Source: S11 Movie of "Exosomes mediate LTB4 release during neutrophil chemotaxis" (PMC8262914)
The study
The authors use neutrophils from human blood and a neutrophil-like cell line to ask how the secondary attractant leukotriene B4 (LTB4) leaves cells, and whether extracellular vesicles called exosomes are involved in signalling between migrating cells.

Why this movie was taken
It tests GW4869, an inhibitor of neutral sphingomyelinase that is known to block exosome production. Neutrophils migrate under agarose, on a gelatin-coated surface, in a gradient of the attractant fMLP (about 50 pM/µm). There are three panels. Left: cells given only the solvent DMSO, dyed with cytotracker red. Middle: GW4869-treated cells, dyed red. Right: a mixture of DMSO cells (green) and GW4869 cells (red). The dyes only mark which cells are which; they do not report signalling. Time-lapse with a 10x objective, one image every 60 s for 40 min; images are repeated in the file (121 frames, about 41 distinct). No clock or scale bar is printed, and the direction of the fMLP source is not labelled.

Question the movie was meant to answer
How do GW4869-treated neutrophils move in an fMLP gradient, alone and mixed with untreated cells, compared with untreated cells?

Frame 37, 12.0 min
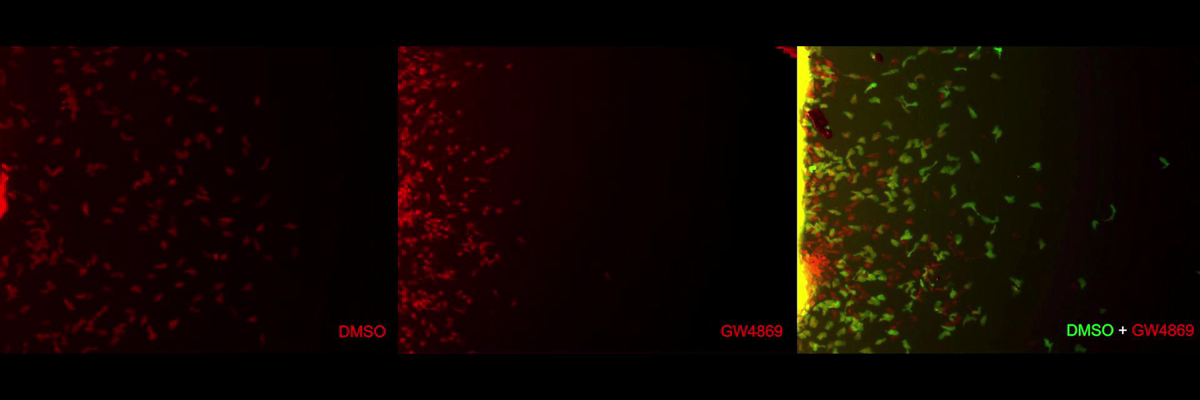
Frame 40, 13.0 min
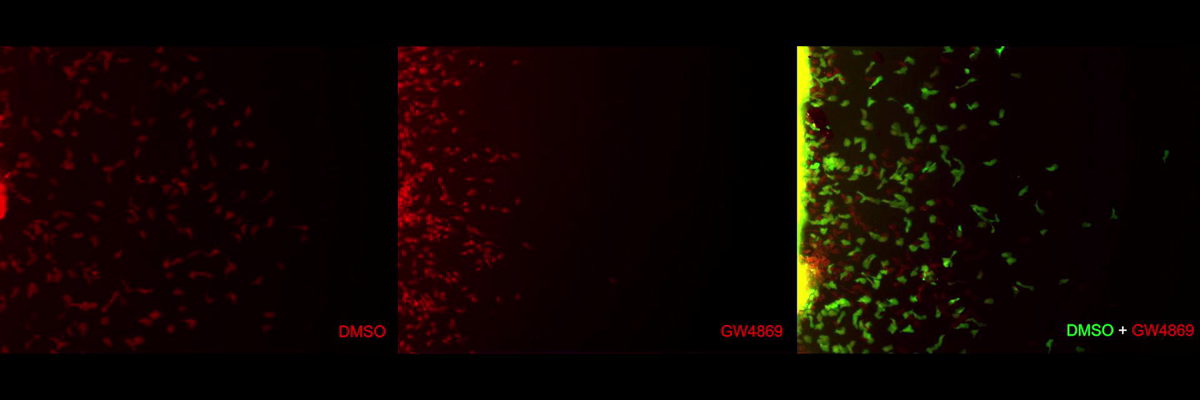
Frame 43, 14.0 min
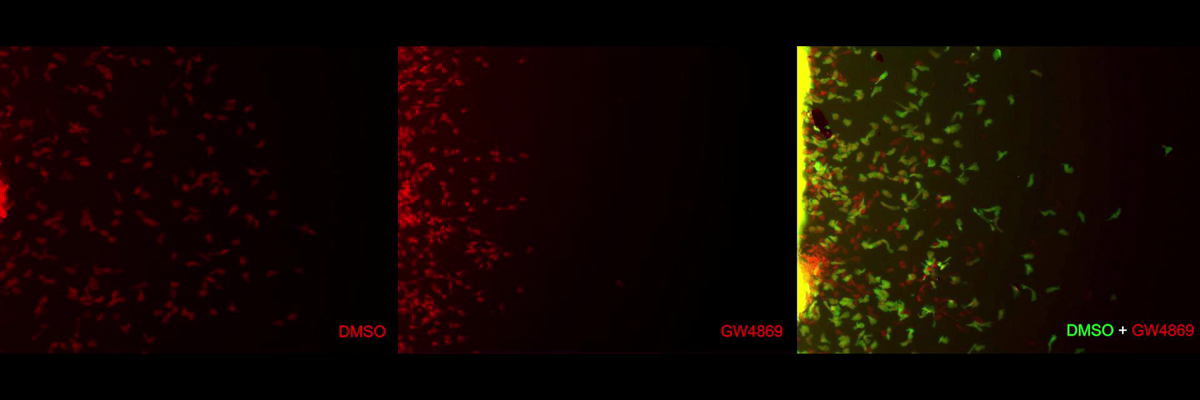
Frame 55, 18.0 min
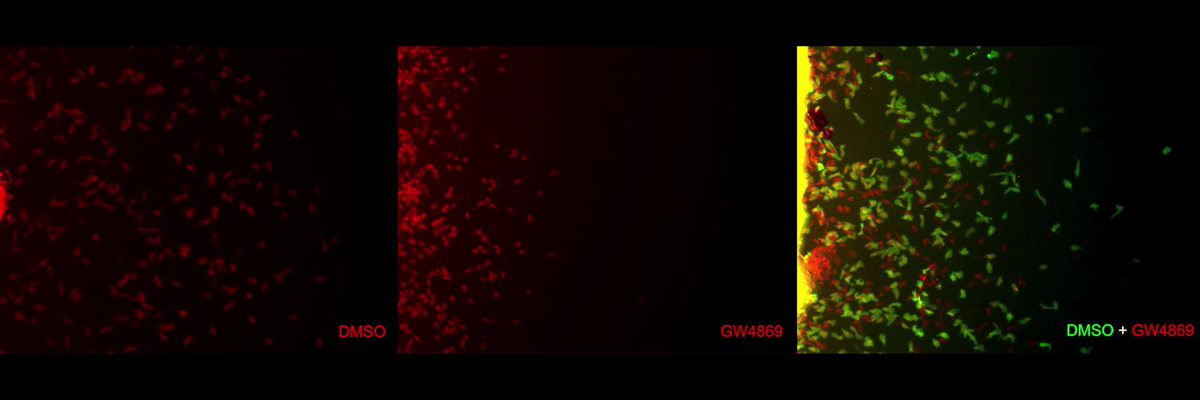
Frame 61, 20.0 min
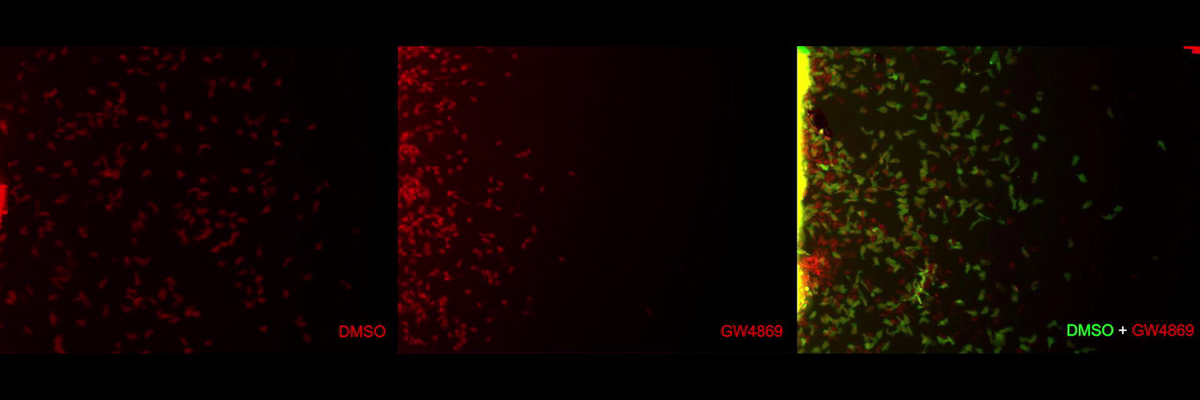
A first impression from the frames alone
A bright compact body drifts slowly and steadily outward for about 30 min, and many near-well DMSO clumps form around it. Seen: a bright, compact DMSO-dyed body sits at the well edge at about 9-12 min. What looks like the same body can be followed through nearly every sheet frame, always moving away from the well with little sideways shift. It covers several cell lengths in 30 min, a small fraction of a body length per minute, while DMSO neighbours move a body length or more. Near 38-39 min there are two such bodies. Several transient clumps called independent in the notes lie on or beside it (about 13, 22, 24-25, 28 and 30-32 min). Inference: it may be a dying cell or fragment that is pushed or handed on by passing neutrophils, so that it reports collective flux, while briefly attracting them as a moving mini-swarm focus. A sick, slow but still chemotactic cell is the alternative. Neither the steady drift nor the link to the clumps is explained by the background.

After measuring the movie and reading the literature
Moving neutrophils may carry a small bright body
In one crowded field of migrating human white blood cells, one small, very bright dyed body moves away from the well in fits and starts with other cells mostly touching its rear; whether they push it, carry it, or simply travel with it was not tested.

The limits come first. This is one body in one movie. Nothing shows that it is dead, images one minute apart cannot show one cell handing it to the next, and the test of whether contact moves it came out negative: its steps do not scale with rear crowding or cell cover, and crowding is no greater before large steps than small ones.

What is seen is real. Among untreated (green) neutrophils streaming from the well, one body is brighter and less red than its neighbours, and late in the movie small and round: 12-26 px at half maximum against a median of 34 px, with overlap. It goes 82 px outward and 5 px sideways between 8 and 37 min while the well edge stays fixed to 0.1 px. From 23/24 to 36 min it is one object, always among the three strongest green maxima, and a second linker finds it as the only compact drifting track of 20. Its link to the body at 8-12 min is probable only.

The drift is not steady: the body creeps, stalls for eight minutes with five backward steps, runs at 5.9 px/min, pauses and runs again. Running, it is about as fast as ordinary cells. From 37 min there are two bodies, both nearly still by 40 min.

From 24 to 37 min untreated cells lie mainly on its rear side in 11 of 14 minutes; none of 26 co-moving points exceeds 10. Cover beside it is 0.54 against 0.375 +/- 0.034 around random cells. The excess is clear only within about one cell length and, in the 8-16 px ring, is absent at 32-37 min. That argues against a focus attracting cells from a distance; attraction at contact range is not excluded. It fits carriers or pushers, but cover from two or three minutes earlier shows the same rear skew, so the crowd may simply follow the same path.

I favour a remnant or fragment moved by touching neutrophils, at about 45%; a small sick cell moving itself is the main rival. The same search found no such body in S10 (0 of 12 tracks) or one S12 panel (0 of 7).

Figs 5 and 6, S6 and S7 and the passages I searched do not mention it. Neutrophils engulfing dead neutrophils and amoebae carrying cargo are known. What is new is a single suggestive case, with its cause untested.

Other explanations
1. A small, sick but self-propelled cell travelling just ahead of others (about 0.25). For: cell-like before about 20 min, moves at ordinary cell speed, outward, steps unrelated to contact. Against: round without a visible tail after 24 min, splits, then nearly stops.

2. Bright material inside, or a bright part of, living cells, including uptake of a fragment (about 0.2). For: seen at the ends of cells at 33 and 39 min. Against: often beside rather than within an outline. 10x cannot decide, and this shades into the best explanation.

3. Different bright cells joined into one track (about 0.05 for 24-37 min; about 0.35 for joining 8-22 to 24-37 min). Against for the later part: top-three contrast every minute and recovery by a second linker.

4. A moving swarm focus acting at a distance (about 0.05). For: extra local cover. Against: no significant excess beyond 12 px, absent in the 8-16 px ring at 32-37 min, cells behind rather than all round. Attraction at contact range is not excluded.

5. Stage drift or repeated frames: rejected. Display scaling changes between frames, so brightness over time cannot be read.

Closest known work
Nearest: PMC1716176 (opened, passages), mouse lung neutrophils engulfing apoptotic neutrophils and debris. Same: neutrophils handling neutrophil remains. Differs: fixed tissue, no transport seen. Left as new: one remnant-like body moving outward with cells at its rear in a live gradient assay.

PMC6364505 (opened, passages): Dictyostelium carries particles, guided by chemotaxis, and moves large cargo collectively. Same: cargo carried by amoeboid cells. Differs: amoebae, artificial cargo.

PMC8298094 (opened, passages): a rounded, non-motile pioneer neutrophil becomes the centre of a persistent swarm and sheds fragments. Differs: stationary and attracting.

PMC9038224 (opened, passages): review; dying cells and LTB4 in swarming, and swarms without cell death.

PMC6746390 (not opened; abstract opening only): neutrophil-to-macrophage shuttling of conidia.

The searches returned no paper showing relay of neutrophil remains under agarose; they cover only titles and abstracts of open papers.

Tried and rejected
Contact drives steps: not supported by correlation or by large against small steps. Time-shifted cover: skew at -2 and -3 min is as high as at the true time, though near zero or negative at other shifts; cover at +2 and +3 min stays high (0.52, 0.50). Same-place cover at other times: mixed. Stage drift: at most 0.1 px. Image correlation for neighbour flow: dominated by zero shift and implausible for DMSO alone, not used. Nearest-neighbour speeds: prone to mislinking, used only roughly. The first skew test returned NaN and was discarded; valid rerun in a check. A first automatic search recovered only part of the body; replaced by a check. A second bright cell in the upper field is a polarised living cell without rear crowding (skew -0.06, cover 0.35). The clump near (920,290) stays put and is a separate thing; as a positive control for crowding it scored high mainly from 32 min, so the crowding measure has only a partial positive control.

